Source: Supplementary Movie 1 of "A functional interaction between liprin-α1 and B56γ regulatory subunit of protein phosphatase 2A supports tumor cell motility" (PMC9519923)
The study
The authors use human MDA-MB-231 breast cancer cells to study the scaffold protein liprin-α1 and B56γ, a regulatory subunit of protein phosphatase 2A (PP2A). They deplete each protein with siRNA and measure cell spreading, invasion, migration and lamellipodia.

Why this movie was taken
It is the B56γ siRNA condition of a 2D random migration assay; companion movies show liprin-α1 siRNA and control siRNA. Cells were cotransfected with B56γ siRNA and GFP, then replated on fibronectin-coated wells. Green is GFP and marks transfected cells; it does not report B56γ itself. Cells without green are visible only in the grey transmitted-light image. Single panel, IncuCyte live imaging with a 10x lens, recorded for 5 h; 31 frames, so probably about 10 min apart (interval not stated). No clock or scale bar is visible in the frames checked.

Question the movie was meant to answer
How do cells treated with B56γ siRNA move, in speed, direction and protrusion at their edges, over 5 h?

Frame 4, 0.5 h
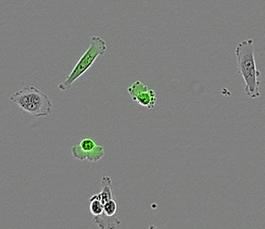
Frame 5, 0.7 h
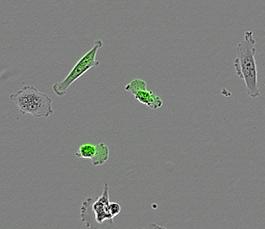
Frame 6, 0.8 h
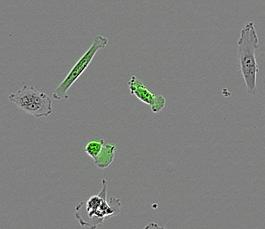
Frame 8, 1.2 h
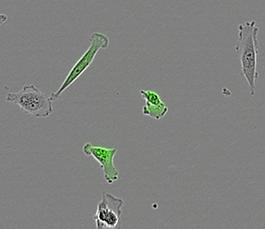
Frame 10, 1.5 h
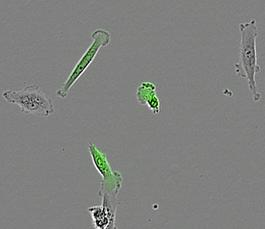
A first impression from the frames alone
Compact GFP cell may be a slow pole-to-pole oscillator rather than an erratic turner. Seen: read in order, the dominant lamella sits mostly at one pole around frames 4-5, at the opposite pole by 6-8, back at the first by 10-12, opposite by about 14-16, first side or flank by 17-20, opposite by 21-23, first side by about 25-29, and opposite at 30-31. Onsets at the same pole are about 1.0-1.5 h apart, and the cell ends near its start. Some switches pass through a bipolar stage, others through a flank sweep. Established: periodic polarity reversal occurs in other cells, especially when confined to lines, through delayed feedback between protrusion, adhesion and contractility. Inference: this unconfined cell may have a slow front-rear clock, so low persistence would come from regular reversal, not random loss of direction. The notes describe each switch but not the regularity. This is one cell with about four cycles, scored by eye.

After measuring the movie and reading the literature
One free cancer cell reverses every 40 minutes
One breast cancer cell on an open fibronectin surface crawled back and forth along the same line for over four hours, turning round about every 40 minutes, more regularly than memoryless turning would give, but it is a single cell and the cause is untested.

Limits first. This is 1 cell of 5 scored, with six complete half-cycles; no other cell repeats it, only two comparators are clean and full length, and no test of cause is possible with these files.

The compact GFP cell looks erratic, but its front alternates between two ends of one line. The broad lamella sits upper left, then lower right, and so on, as the first reader listed. The whole cell follows: 95% of its movement lies on one axis, turning at frames 4, 8, 12, 16, 20, 24 and 29. At 10 min per frame it reverses about every 40 min. After five hours it is almost where it began (net/path 0.02). Drift, segmentation and repeated frames do not explain this.

Is it a rhythm? The autocorrelation test asked for was run. The lamella's side is opposite after 40 min (-0.74) and the same after 80 min (+0.56); shuffled data and memoryless switching almost never do this (P of 0.0002 or less). Against that: an earlier polarity measure was not significant, position alone does not beat a random mover in a box, the spectral peak is not distinctive, and smoothing spreads the half-cycles to 3-5 frames.

The reading I favour, at under even odds, is delayed-feedback competition between two opposite lamellipodia. Several switches pass through a two-ended stage, and timing varies less than distance. But the two tips tend to move together (r=+0.47), so this is shuttling of the whole cell, not pure trading of protrusions. Chance regularity with a minimum lamella lifetime, and trapping by the cell's own deposited matrix as in MDCK cells, both remain open.

The source paper shows the first hour of this cell and reports shorter, more frequent lamellipodia, but I found no rhythm reported. Its plotted directionality is slightly higher after B56γ loss, so this cell does not explain the population phenotype.

Pole-to-pole oscillation of this cell line is already published on lanes whose ends and length set the rhythm, and antiphase lamellipodia are known in melanoma cells. What is left as new is one cell doing it without a visible lane and with a shorter cycle: a new case of a known kind. A decisive test is many isolated control and depleted cells, 1-2 min frames for 24 h, on fresh and cell-conditioned fibronectin: an internal clock should keep its period, a footprint trap should lose it.

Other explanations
1. Chance regularity of a turner with a refractory time (each lamella needs about 30-40 min), in one cell picked by eye. For: about 3.4 cycles; boxed-mover test not passed on position; polarity measure was the second tried. Against: polarity P of 0.0002 or less survives correction for about ten cells, but a refractory null was not run on polarity; run lengths alone still give P=0.003 for gamma shape 8. About 25%.
2. Self-footprint trapping: the cell turns at the edge of its own deposited matrix, with no internal clock (MDCK, Caco2). For: it returns to the same zone with no visible barrier. Against: turning points do not creep outward steadily (NW -5, -16, -6, -9; SE +9, +11, +13 px; the SE ones do rise slightly), and the surface is already coated. About 20%, not excluded.
3. Invisible adhesive stripe or scratch: for, one fixed axis; against, none visible. About 5%.
4. Drift, registration, segmentation artefact: excluded. Remaining 5%: other.

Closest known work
Nearest: PMC7153896 (opened): same cell line, 10-min frames, quasi-periodic pole-to-pole migration; differs: confined on 120-270 um lanes, none periodic on 70 um lanes, mean reversal time about 100 min, period grows with lane length. Left as new: one cell doing this with no visible lane and a shorter cycle. PMC5436877 (opened): melanoma cells with two lamellipodia in antiphase on fibronectin posts, with model; differs in cell type and topography. PMC8257581 (opened): regular oscillation of MDCK/Caco2 on fibronectin lines through their own footprints; 2D paths treated as self-attracting walks. PMC9395190 (opened): cell fragments in 3D matrix turning about every 36 min. PMC12392504 (opened): MDA-MB-231 limit cycle on two-square patterns; stationary on average on rectangles, near-linear dynamics in free 2D. PMC5034239 (opened): liprin/ERC1 lamellipodia assay; no oscillation passage found. PMC11145245 (footprint model with oscillatory state, may cover free cells): not available. PMC7380942: abstract only.

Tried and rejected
First polarity measure (GFP-weighted centroid) not significant (P 0.05-0.42); replaced because it missed the visible nucleus, so the second measure's P is optimistic. Position against a boxed mover: not significant. Spectral peak: not distinctive. Cell length: no clear rhythm. Antiphase of the two tips: not found, r=+0.47. First GFP mask leaked into halo. Spindle and lower control cell cut short by the polarity tracker; an earlier spindle track jumped to a neighbour; the spindle's GFP centroid shows no comparable rhythm. Paired control cells turn slowly round each other, a contact effect.

